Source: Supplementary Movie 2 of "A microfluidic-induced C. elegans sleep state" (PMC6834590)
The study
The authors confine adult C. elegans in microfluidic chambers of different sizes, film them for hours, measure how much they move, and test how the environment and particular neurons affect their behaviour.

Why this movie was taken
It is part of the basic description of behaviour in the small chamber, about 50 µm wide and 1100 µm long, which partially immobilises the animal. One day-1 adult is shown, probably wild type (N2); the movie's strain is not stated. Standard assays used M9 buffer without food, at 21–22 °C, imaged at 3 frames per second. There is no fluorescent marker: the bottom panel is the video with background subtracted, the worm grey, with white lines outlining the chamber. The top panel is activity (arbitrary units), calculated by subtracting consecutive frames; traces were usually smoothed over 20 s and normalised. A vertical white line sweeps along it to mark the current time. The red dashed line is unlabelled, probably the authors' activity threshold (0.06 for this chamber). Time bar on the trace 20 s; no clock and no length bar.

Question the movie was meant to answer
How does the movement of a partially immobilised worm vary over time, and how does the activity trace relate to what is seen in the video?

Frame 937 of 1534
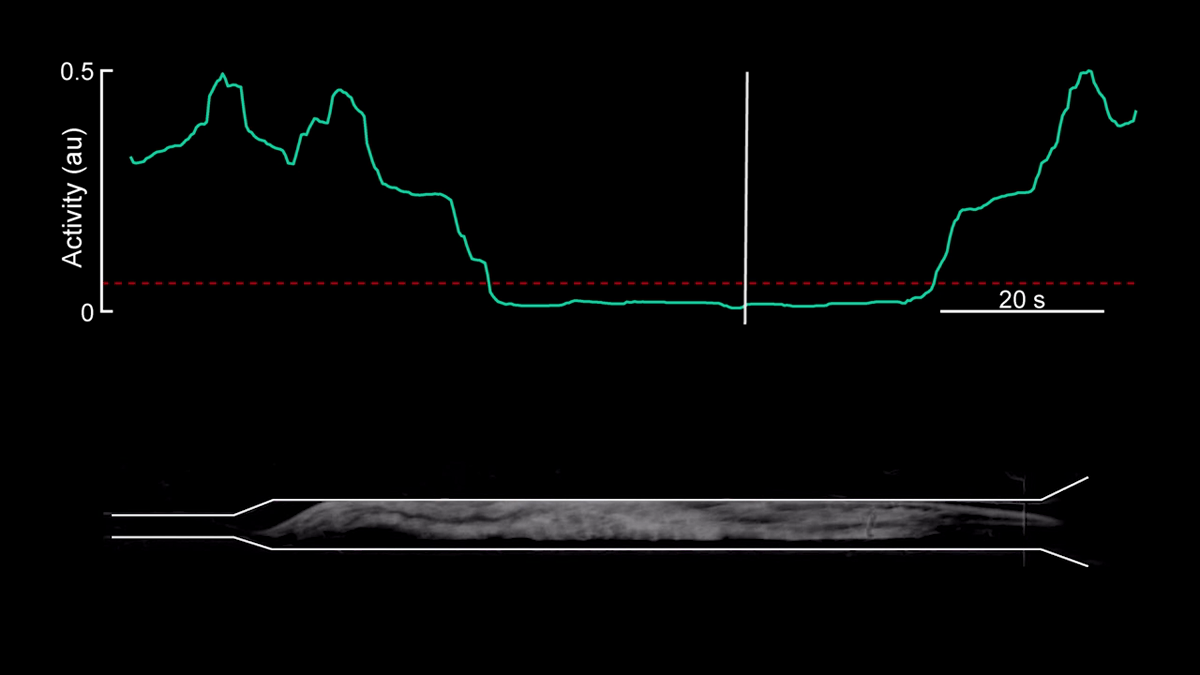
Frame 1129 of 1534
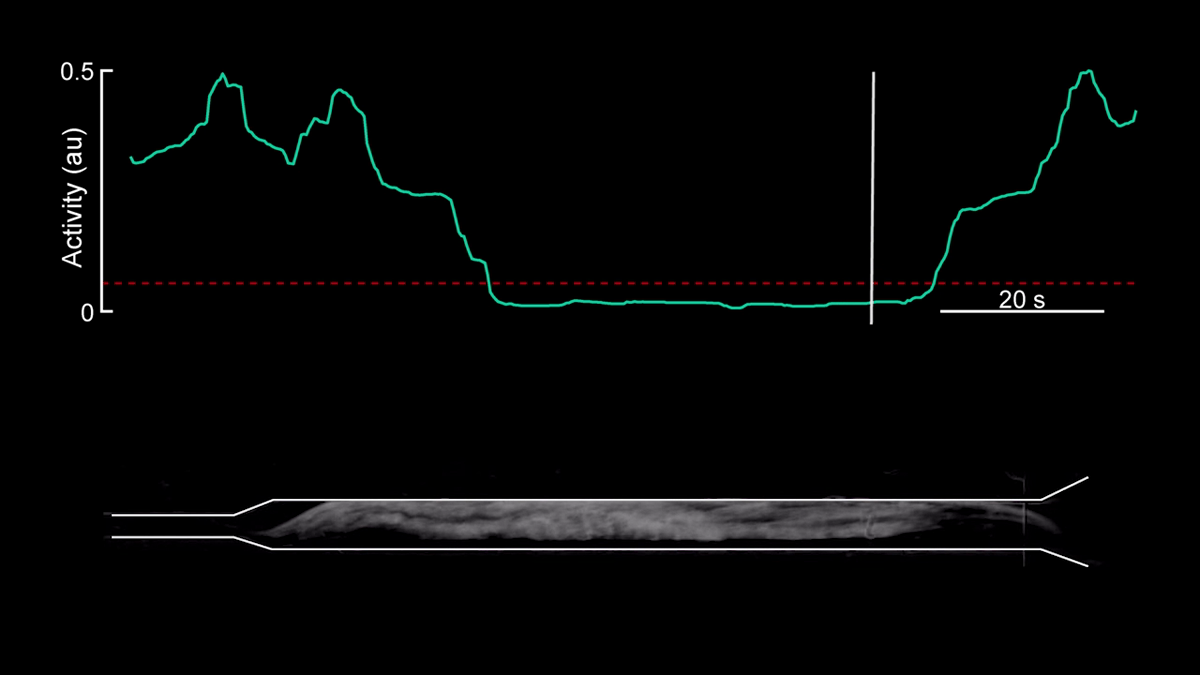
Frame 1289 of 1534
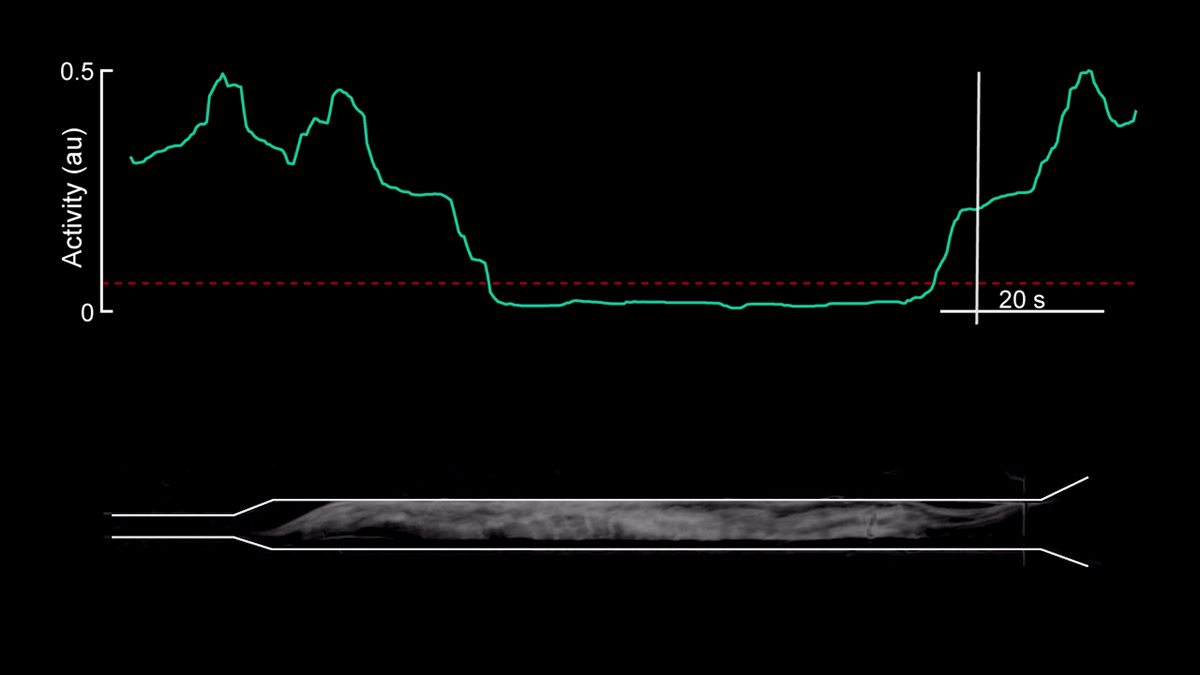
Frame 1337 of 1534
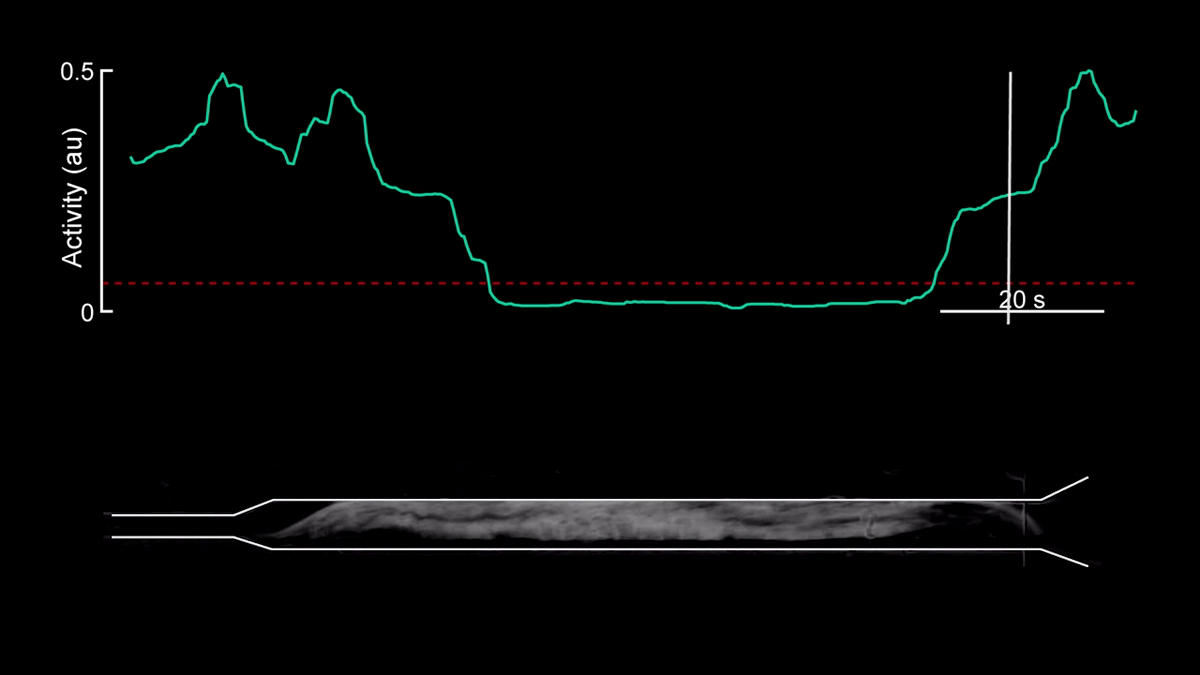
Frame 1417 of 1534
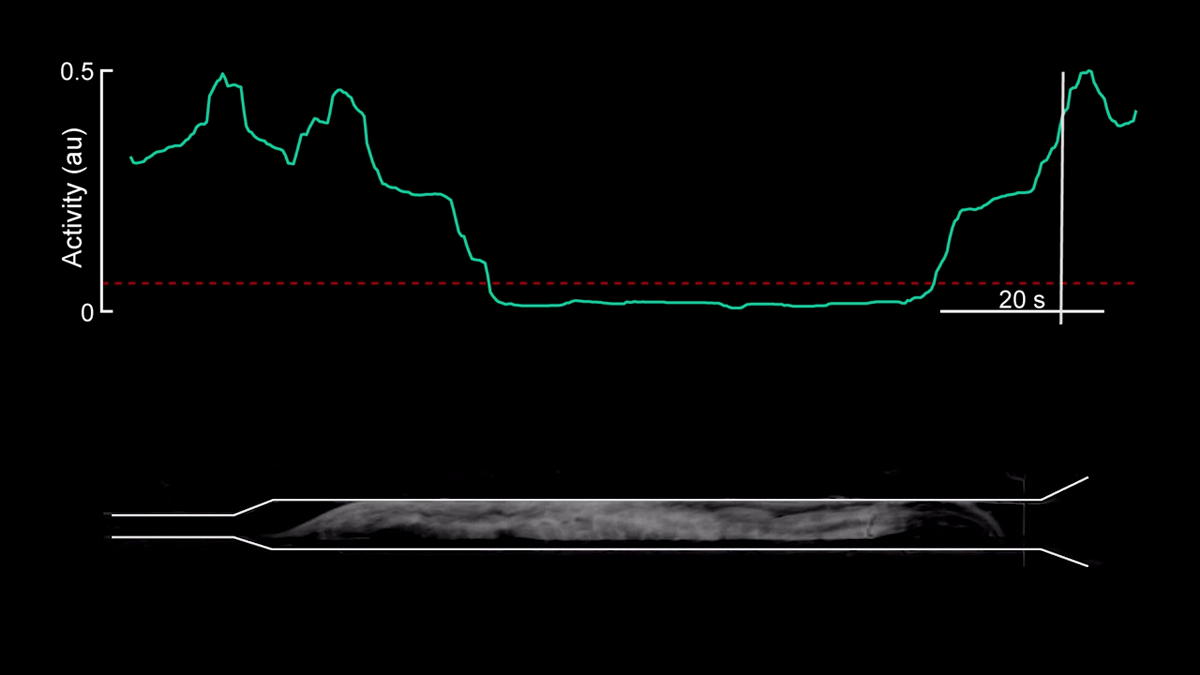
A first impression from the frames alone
Head bends occur inside the bout while the trunk and tail stay still, and the activity trace stays flat. Seen: at about 83-85 s and again near 91 s the head bends clearly, then returns to near stillness, while mid-body and tail hold posture and the trace stays near 0.02. Known: brief twitches during adult sleep bouts have been reported in freely moving worms. Inference: these may be failed exits, with inhibition of the head briefly lifting, or twitches within a maintained state. The published measure would count this period as uniform quiescence, so partial-body states could be missed.

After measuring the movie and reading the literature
Head twitches while a worm's body sleeps
In one filmed sleep-like pause, a partly immobilised worm moved its head in five episodes while its middle and rear stayed almost still and the smoothed activity graph stayed flat; brief twitches in sleeping worms are already known.

What cannot be tested comes first: the movie has no calcium signal and no arousal test, so neither the cause of the bends nor the depth of sleep is known, and a link with waking cannot be established from one bout.

What is seen is clear. In 19 of 82 image differences within the bout, grouped into 5 episodes, head or neck moves by at least half its waking median while mid, posterior and tail stay below a tenth of theirs. At 1033-1057 and 1129 the head exceeds its waking median, while the mid-body changes by 3-6 pixels and the posterior by 0-1. Chamber marks stay fixed, and anatomy puts the head at the flare.

Several measurements go against the first reader's wording. The anterior trunk joins at 1048. The tail moves at 739 and 802. Three episodes precede the stated window. Movements continue at 1138-1210. The head-only pattern also occurs in 7 of 55 waking differences.

Late clustering is weak. Three of 5 episodes begin in the second half (p=0.5), although motion amount is higher there (shift p=0.049). During exit the head moves at 1192-1282 before the mid-body starts at 1288. Gradual waking from the head is therefore possible in this bout.

It does not repeat as head movement: 0 of 2 comparable movies. In Movie 3 the tail moves in 11 of 53 pre-light differences and the head in none; Movie 5's sleeper is nearly still.

The published trace stays near 0.01-0.02. A 20 s mean of displayed pixel counts predicts about 0.07 at the bends, a median about zero, but a ROI omitting the head would also give a flat trace, and display contrast differs from the raw data. So processing hides the bends; which step is unknown.

The ordinary explanation is best: brief twitches within maintained quiescence. The Methods exempt twitching under 15 s, Fig. 2b plots nose speed in sleeping worms, and later adult work includes twitches in sleep bouts. PMC7252393 already scores head-mobile, body-immobile animals and ties head quiescence to RIS function. Figs 3 and 6 and the supplementary legends add no regional data.

What is left is small: one bout in which strong local movement is invisible in the whole-animal trace. The decisive test is unsmoothed regional scoring over many bouts, aligned to exit, with RIS imaging and a time-shuffled control.

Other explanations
1. Gradual waking or failed exit, starting at the head (about 0.3). For: second-half motion higher (shift p=0.049); head is active at 1192-1282 while mid stays at 24 pixels or fewer, and mid and anterior trunk jump only at 1288. Against: 3 of 5 episodes late (p=0.5); episodes at 649 and 811 are far from exit; one bout; Movie 3 shows the tail moving with a still head.
2. Head at the flare is the least confined part, so weak motor output shows there first (may coexist, about 0.3). For: the trunk fills the chamber; 7 of 55 waking differences show the same pattern. Against: the trunk moves readily in most of wake.
3. RIS inhibition of the head lifting briefly: no calcium here, untested; plausible because aptf-1 mutants fail mainly in head quiescence.
4. Drift, flow or display artefact (below 0.03). Against: fixed landmarks, local bends, near-zero mid-body and posterior.
5. For the flat trace only: a ROI omitting the head (about 0.2). ROIs ending at x=950 or 870 predict 0.024 or 0.005 with a mean, so a median filter is not required.

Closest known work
Nearest: PMC7252393 (opened): animals in stress-induced sleep scored immobile, head mobile with body immobile, or both mobile; aptf-1 mutants fail mainly in head quiescence. Same: head-only state. Differs: agar, 5 s observations, no timing within a bout.
PMC7939084 (passages opened): adult microfluidic sleep bouts include momentary 'twitch' movements that do not signal exit. Same: twitches within bouts. Differs: no region given in those passages.
PMC4099128 (passages opened): quiescence scored at 18 body positions in larvae entering lethargus bouts. Differs: larvae, bout entry.
PMC6834590 (source, opened): twitches <15 s tolerated.
Left as new: only a regional count for one microfluidic bout, and that its published trace does not show it.

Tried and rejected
Flare end as tail: rejected by anatomy. Drift or splicing: rejected. Late clustering: not supported when movements are grouped into episodes (3 of 5, p=0.5), weakly supported by motion amount (p=0.049). My first-draft claim of about 7 s of near stillness after 1129 was wrong: movements continue at 1138-1210. My first Movie 3 count (12 of 57) included frames after light onset; corrected to 11 of 53. Filter identification: mean and median both correlate at about 0.95-0.96 with the trace, so undecided; a cutoff of 30 on display pixels correlates less well (at most 0.82), so display contrast differs from the authors' raw data. Nose-tip tracking was too coarse to use alone.

